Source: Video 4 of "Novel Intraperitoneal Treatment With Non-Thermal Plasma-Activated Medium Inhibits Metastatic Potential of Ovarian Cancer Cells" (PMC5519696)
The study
The authors expose cell culture medium to non-thermal plasma to make plasma-activated medium (PAM), dilute it, and test what it does to the motility, invasion and adhesion of the human ovarian cancer line ES2 in culture, and to tumour spread in mice.

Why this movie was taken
Videos 1-6 are real-time recordings (IncuCyte imaging system) of ES2 migration and invasion, made to accompany endpoint wound-healing and Transwell assays. Videos 4, 5 and 6 form one set, probably the invasion assay, in which cells would move through a gel. The available text does not say whether Video 4 is the untreated control or a PAM dilution. Single panel, transmitted-light greyscale; no fluorescent marker is described. The blue overlay is not explained; it is probably a software mask of the wound area at the start. Printed clock: day 0, 0:00 to day 1, 12:00 (36 h), about 1 h per frame judging by the frame count. Scale bar 200 µm; field 1.18 x 1.18 mm.

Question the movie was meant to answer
Do the cells at the wound edges enter the cleared area over time under this condition, and how far and in what manner?

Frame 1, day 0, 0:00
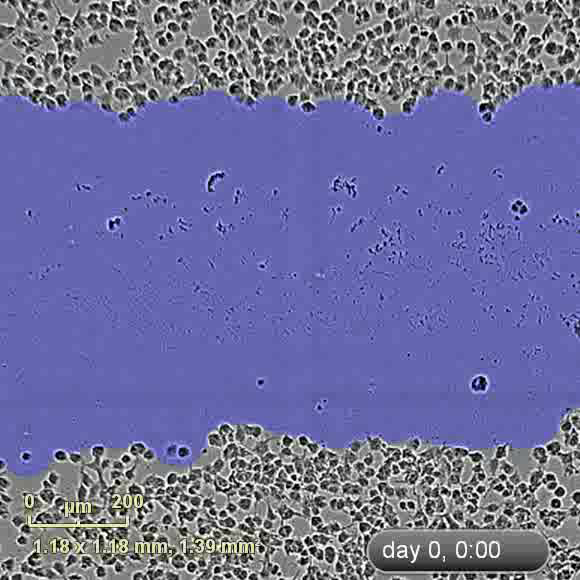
The system is two facing sheets of ES2 cells, a human ovarian carcinoma line, separated by a cleared strip about 700 µm wide. Losing neighbours on one side normally frees edge cells to polarise: Rac-driven actin assembly pushes out a protrusion, integrins grip the substrate, and myosin pulls the body forward. Mesenchymal-like cancer cells often do this singly rather than as a joined sheet. If this is the invasion assay, a gel also fills the gap, so cells must squeeze through it or digest a path with matrix metalloproteinases. The experiment asks whether cells under this condition, either control or a PAM dilution, can do so.

At time zero invasion has not begun. Both fronts are abrupt, and the edge cells are mostly rounded, with no long protrusions reaching into the strip. Behind them the cells are crowded but leave bare patches, and only some are spread or joined by thin processes, which suggests a loosely cohesive population. The rounding probably reflects recent wounding and gel overlay, though an early PAM effect cannot be excluded. The strip holds only a few isolated round cells and scattered fragments, probably left by the scratch, so later arrivals should come mainly from the edges.

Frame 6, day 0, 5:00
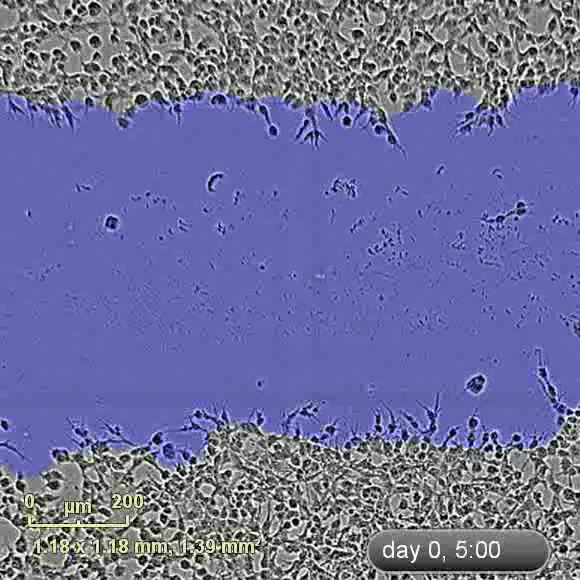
The edge cells have switched from rounded to invasive. After a lag of about an hour, the first fine spikes appear at 2 h, bodies start leaving the fronts by 3 h, and by 5 h both edges bristle with elongated cells. The longest reach, a file of cells at one end of the lower front, extends roughly 130 µm into the strip. The lag probably covers re-attachment and rebuilding of polarity. Cells behind the edges also elongate, so the initial rounding was largely reversible.

These cells lead with thin, often branched protrusions, not broad lamellipodia, which fits movement through a gel, where actin-rich tips probe for gaps and probably deliver proteases locally. Some followers line up behind leaders, perhaps using the same path, while the fronts do not advance as sheets. In the strip, one small cluster also extends a process, but two round bodies stay round, so matrix contact alone does not trigger spreading this early.

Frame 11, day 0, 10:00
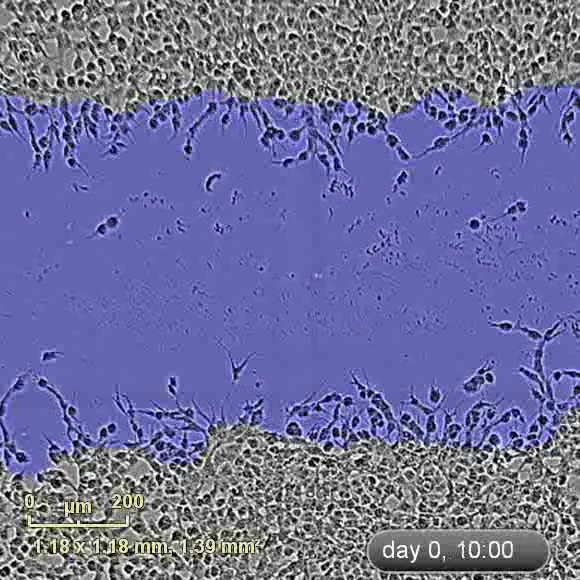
Invasion is now sustained: many followers are entering the strip behind the first leaders, as branching files rather than a sheet. Strands from both fronts commonly reach about 80-130 µm, roughly twice their earlier length, or on the order of 10 µm/h. If a gel is present, leaders are probably opening paths that followers reuse. The longest file forks at 7 h, and from 8 h its lead cell heads sideways, suggesting local probing rather than a strong directional cue.

Cell-cell adhesion is weak enough for leaders to move alone. The fastest is already free near one margin of the lower front by 7 h and moves about 100 µm in 3 h, some three times faster than the average strand. A second leaves the lower front by 9 h with two forward protrusions, and a third separates from an upper file by 10 h.

The earlier round bodies were delayed, not inert. One elongates and appears as a pair by 8 h; it was already two-lobed at the start, so a loosening doublet is more likely than a division. The other, a clump, extends processes and sheds a round cell. Bare patches behind the fronts are also filling, through proliferation, rearrangement or both.

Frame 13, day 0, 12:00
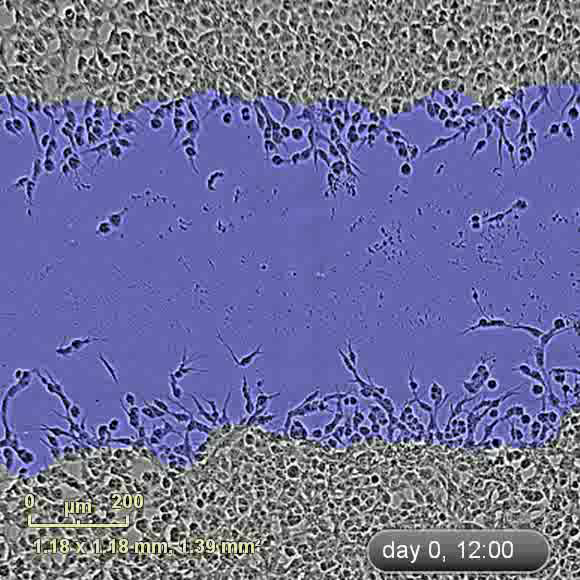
Invasion continues, but individual cells move in bursts. Along the lower front, a leader still joined to its strand at 11 h is a free spindle about 40 µm further out by 12 h, far faster than the average strand advance. It has probably let go at the rear, with myosin contraction pulling the body forward. The fast free leader seen earlier keeps moving outward and is now a free pair, having either divided or been joined.

Direction seems to be settled by competition between protrusions. In the forked single cell, the body has shifted into one arm while the other stays thin. The leader of the longest file moves sideways about another 50 µm, and from 11 h also holds a thin process toward the opposite front.

Detachment can reverse: the cell that separated from the upper file has rounded and now lies back near its tip, so that escape was only temporary.

Proliferation also contributes. A round cell within the strip becomes two touching round bodies by 12 h, probably a division, so at least some cells under this condition seem able to cycle. The middle of the strip remains largely uninvaded.

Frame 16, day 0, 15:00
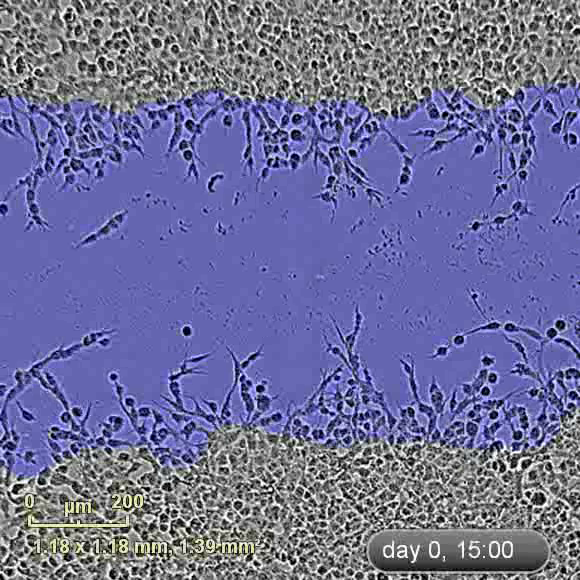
Invasion is now consolidating as followers catch up with leaders that had broken free. Along the lower front, the free pair sits at the head of a continuous file by 13 h, although its tip has gained only about 20-30 µm since 12 h. The free spindle has rounded and now caps a strand, and the forked cell has also been joined from behind. Followers are probably tracking matrix already opened or aligned by those leaders.

Migration remains intermittent. The longest file's lead cell advances about 80 µm by 14 h, then stalls as cells behind it round up, perhaps for mitosis. Its process toward the opposite front has stayed thin and barely moved, so for now the sideways arm carries the cells. Another lower-front cell breaks away as a thin spindle by 14 h, then rounds by 15 h.

Division very probably contributes: both cells of the isolated pair are round at 12 h, and at 13 h each is replaced by two smaller bodies, four in a row, which then form an elongated file spiked at both ends. Such close timing fits sister cells. The narrowest space between strands growing from the two fronts is now roughly 180 µm.

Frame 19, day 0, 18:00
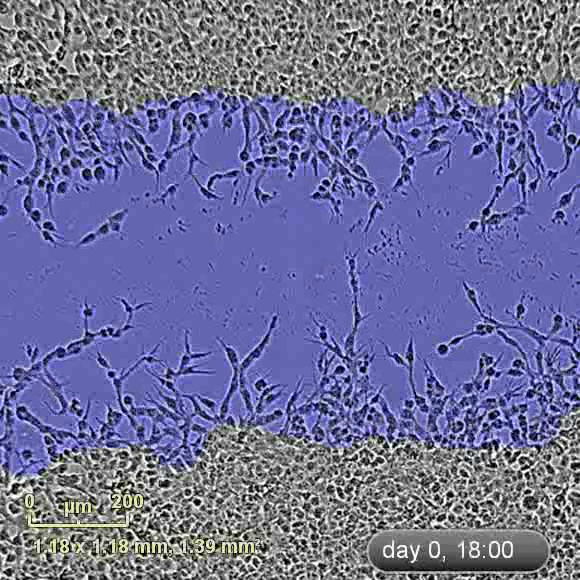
Leaders from opposite fronts are now almost meeting, by fast single-file extension rather than sheet closure. In the middle of the lower front, the tip of a strand advances about 110 µm in 3 h, at 40-50 µm/h at first and about half that in the last hour, while its cells stay in line behind. Facing it, a spindle works free of an upper strand, leaving only about 50 µm between them. The slowing could reflect gel resistance or tension from attached followers.

Polarity stays reversible. The longest file's process toward the opposite front, thin for hours, holds a clear cell body by 18 h, while the sideways tip remains stalled. A second lower file, the one built behind the free pair, sprouts two side branches by 17 h and can be called the branched file.

Isolated cells are also being drawn into the network. A round cell in the strip moves back onto a lower strand by 17 h, and an elongated, spiky cell occupies that spot by 18 h. An upper file has come within about 25 µm of the nearly stationary isolated file.

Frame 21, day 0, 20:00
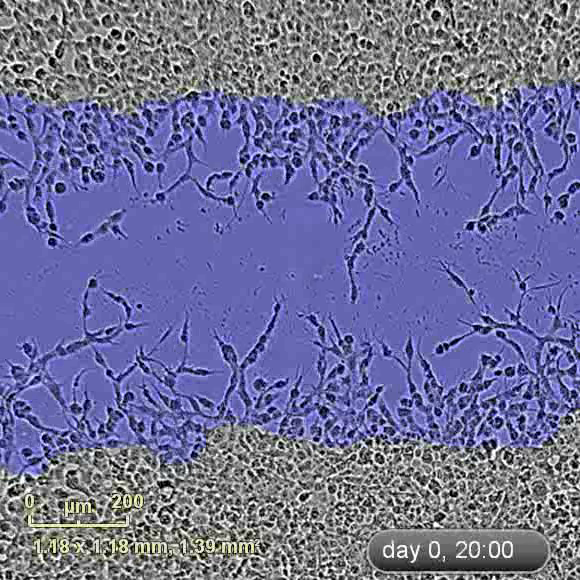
The opposing fronts make contact, but the bridge is lost within about an hour. By 19 h the lower-front strand meets the spindle from above in one continuous file across the strip. By 20 h its base has separated from the lower front, leaving roughly 60-70 µm open, while its cells remain joined to the upper strand. Tension along the file probably broke the weaker rear adhesions; some basal cells may also have slid back into the lower front. In collagen gels, other invading cell groups likewise pull, let go and retract between extensions (PMC4499882). First contact therefore does not mean stable closure, and these cells seem not to stop each other on meeting.

Elsewhere, invasion continues. One arm of the branched file gains about 55 µm toward the opposite front, while its neighbour turns back toward it. At the other end of the lower front, the body that filled the longest file's process now pulls out about 60 µm as a leader trailing a thin tail, and a round cell beside it sprouts several processes. The round cell at that file's stalled sideways tip becomes two touching bodies at 20 h, probably by division.

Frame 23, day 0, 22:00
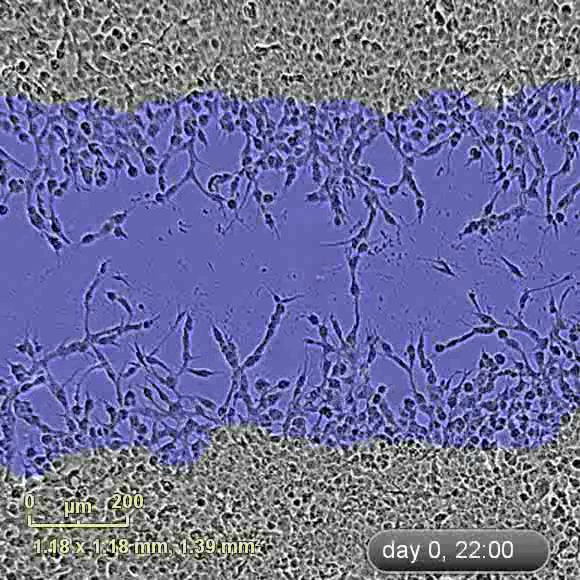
The bridge between the two fronts has re-formed, this time by a protrusion rather than a file of cells. By 21 h a thin process runs from the end of the upper strand to the lower front. By 22 h its lower part is thicker, as if a lower-front cell is moving onto it, while the upper cell body has hardly advanced. Contact is therefore reversible in both directions. The process may follow matrix left open or aligned by the first bridge, though which side built it is unclear.

Leaders keep escaping from the lower front. The leader pulled out of the longest file has lost its connection by 21 h, leaving a short stump with a small bead behind; it then shortens and stalls with forked ends. The neighbouring many-branched cell site sends out another spindle, free by 22 h. Losing the rear attachment does not by itself sustain movement.

An arm of the branched file elongates about 45 µm toward the opposite front, whereas another central tip splits into sideways processes without advancing. At the longest file's stalled tip, the two touching bodies are now one small round cell with a thicker cell behind it, which would fit a daughter re-spreading into the file.

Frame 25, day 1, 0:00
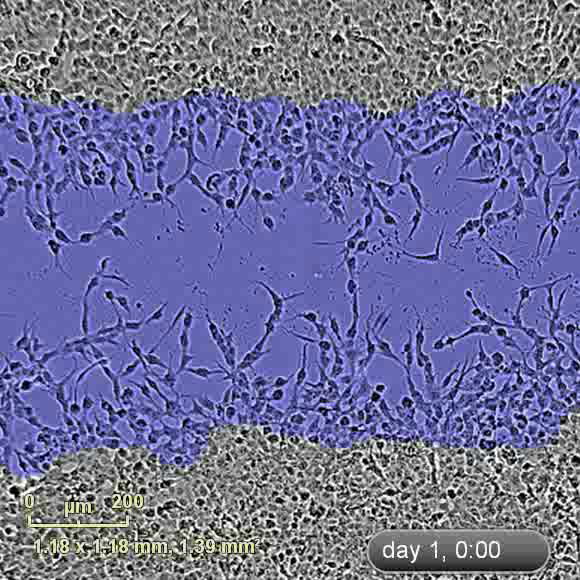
The network is now consolidating more than advancing. The re-formed bridge has become cellular: an elongated body fills its thin lower process by midnight, supporting cell movement along the existing connection, though its origin and its junction with the lower front remain unclear. The isolated upper file has also joined the neighbouring strand, and the leader there sends fine processes toward the branched lower file. That file's own tip cell has rounded up and come away, so the approach now depends on the upper side.

The stalled free spindle was only paused. It forks again by 23 h, then stretches into an L with two arms, the longer about 80 µm, while its body shifts some 45 µm into the arm running along the strip. The other arm points to the upper front and stays thin, so the two still compete. The other free spindle moves only about 25 µm, but toward an upper file.

Detachment also occurs above: a cell leaves a central upper strand by midnight. Meanwhile, the split central lower tip lengthens one process. Most of the middle remains open, so sparse links have not yet produced closure.

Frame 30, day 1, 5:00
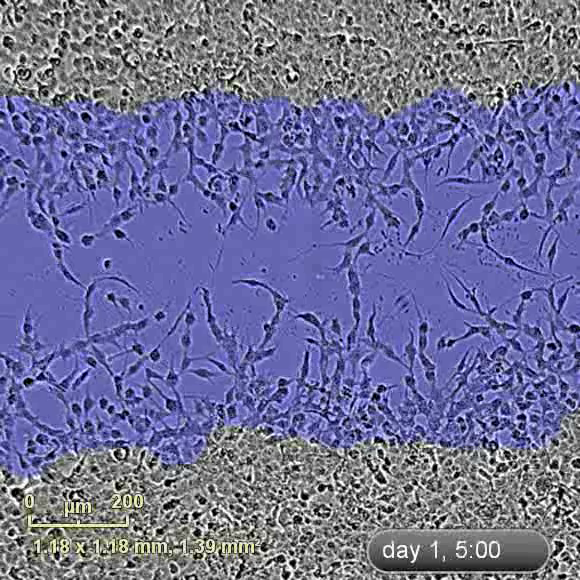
Invasion has moved into bridging: the strip is now crossed by more than the central link, still without sheet closure. The upper leader that sent fine processes toward the branched lower file has moved into one, stretching steadily until it reaches that file by 4-5 h. Near the other end, the second free spindle has joined the upper file and elongated until its tip lies at, or within a few micrometres of, a lower-front process. The central bridge persists as a file of cells, so this second connection is more durable than the first.

The L-shaped cell has resolved its tug-of-war by reversing it. Its body has left the arm along the strip and shifted about 100 µm into the arm facing the upper front, leaving the other as a thin tail, probably through rear contraction. This cell came from the lower front, so it is now completing a crossing, leaving open space for the opposite cells. Persistence or contact with the other side could explain that; a pull toward empty space alone could not.

Attachments remain reversible: the isolated upper file appears separated again, and the cell that left the central upper strand is round and nearly stationary.

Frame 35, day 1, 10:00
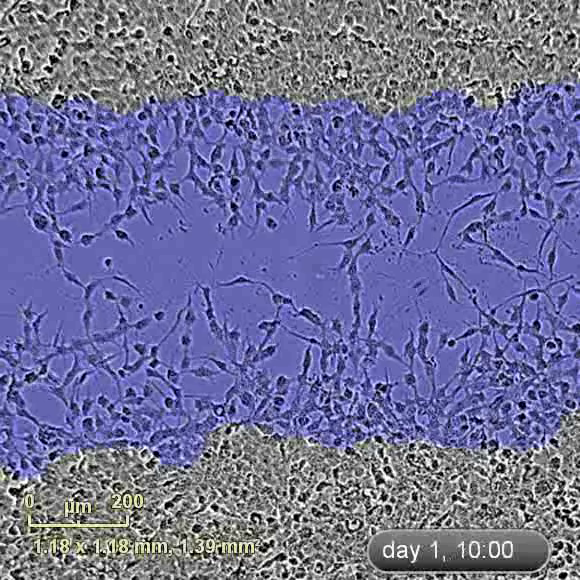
Invasion has shifted from forward advance to joining existing strands. The L-shaped cell's body moves about another 50 µm and merges with an upper file, so it has crossed most of the strip. Its tail has not been fully retracted: by about 8 h it meets a new lower-front process, making a third thin crossing. That process grows from the stump the cell left behind and follows almost the same line outward, good evidence that paths are reused.

The second spindle's near-contact does not hold. At 6 h the cell rounds up and its tip draws back about 60 µm; by 7 h two cells lie in its place, probably daughters, and the front one extends toward the lower front again by 9 h. Division can thus break a link and then help to rebuild it.

Strands also join sideways. In the lower front, the arched leader contacts a neighbouring file by about 8 h, while its tip extends only some 30 µm along the gap. The rounded cells left beside the branched file send it a fine process, and a cell of that file reaches back.

The central and branched-file bridges persist, but a fine process from a central upper strand has largely faded, probably through retraction. Much of the middle stays open, so closure remains network-like.

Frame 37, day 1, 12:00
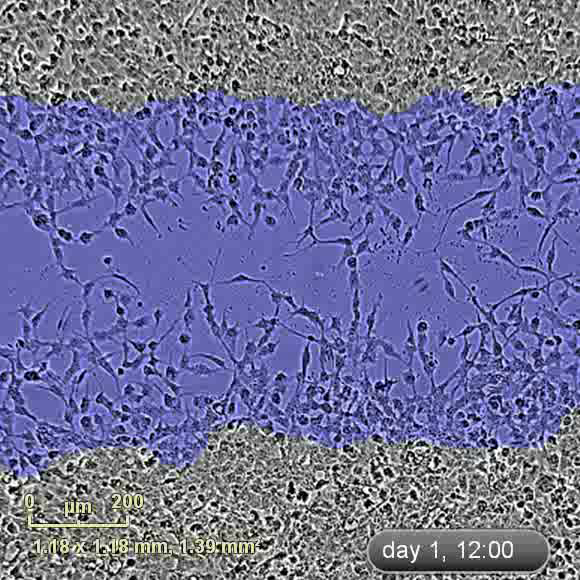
By 36 h, invasion has settled into a remodelling network without closing the gap. The central and branched-file bridges still span the strip. The thin crossing through the L-shaped cell's tail no longer looks continuous: the lower leader's body now sits thicker near its tip, and a small break separates it from the tail above. Local contraction probably overcame a weak contact. A short distance away the opposite happens: the front cell of the divided spindle has stretched out and its process now runs into the lower-front strands, so that link appears restored. The number of crossings holds while their positions change.

Sideways joining continues. A spindle hanging from the upper front moves down to meet the central strand's lateral process, where a several-armed cell now sits. Meanwhile a cell within the central bridge rounds up without breaking it, as do the tip cells of at least two lower strands. Rounding could mark mitosis or lost adhesion; no division is visible.

The arched leader barely moves, and open spans of roughly 120 µm, larger at one margin, remain. These cells can clearly invade and connect under this condition, but one movie cannot show whether PAM slows them.

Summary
The system is two facing populations of loosely cohesive ES2 carcinoma cells invading a gap about 700 µm wide, probably filled with gel. At 0 h the edge cells are mostly rounded. After about an hour's lag they polarise, and by 5 h elongated cells lead with thin, branched protrusions, probably driven by actin and aided by proteases. Followers line up behind them, so by 10-15 h invasion proceeds as branching files. Single cells detach, pause, turn and rejoin, and some round up and divide within the strip. The areas behind the fronts become crowded through rearrangement, proliferation or both.

Opposing strands first meet at 19 h and separate by 20 h. A thin process restores contact by 21-22 h and carries cell bodies by 24 h. A second link forms by 28-29 h. A third contact, at about 32 h, fails by 36 h, while another, lost at 30 h as its cell rounds up, is restored by then. Entry is mostly over by 24 h: textured cover of the strip rises from about 11% (debris) to 70% in the first day but only to about 77% by 36 h. Forward advance thus gives way to network remodelling, probably limited by tension between strands, gel resistance or both.

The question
Yes, cells from both edges enter the cleared area. By 12 h many cells form files, with a few free leaders (12:00 frame). By 20 h the foremost strands have crossed roughly half the gap, and at 24 and 36 h cellular bridges span it. A denser invaded zone follows, reaching about 200 µm from each edge by 36 h, but open spaces remain. The manner is mesenchymal-like, as files and single cells, not as a sheet.

The movie answers how far and in what manner. The treatment is unlabelled, but the companion movies help. At 36 h the same measure gives about 38% cover in Video 5 and 25% in Video 6, and in the faster set it falls in the same order (about 92, 56 and 44% at 12 h in Videos 1-3). Video 4 is therefore probably the untreated control, with PAM in the other two. Their cell sheets start slightly sparser and their gaps wider, so the comparison is not clean. In Video 1 cells start flatter and spread across as a broad population, which supports a gel here.

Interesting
First, opposing cells join on meeting and do not visibly repel each other, and broken links can re-form. This could mean weak contact inhibition plus adhesion, or shared matrix tracks. I am confident of the behaviour, not the cause. Labelling the two sides differently, imaging collagen or laminin, and blocking N-cadherin (if expressed) would separate these.

Second, followers repeatedly occupy leaders' routes. One lower-front cell breaks away, becomes L-shaped and crosses to an upper file; a later process from the stump it left follows nearly the same line. Local paths may therefore guide cells as much as any gap-wide cue. In collagen gels, pulling by invading groups aligns matrix into tracks that favour further migration (PMC4499882). I am moderately sure. Cell tracking, matrix imaging and metalloproteinase inhibition would test it; so would laser ablation of leaders, to see whether followers still use the path.

Third, behind the lower front, contrasting round bodies become about twice as dense between 12 and 36 h, with little change behind the upper front. These could be mitotic, dying or piled-up cells; I have low confidence in any one cause. A caspase-3/7 reporter, a viability dye and a cell-cycle reporter, compared across PAM dilutions, would distinguish them.

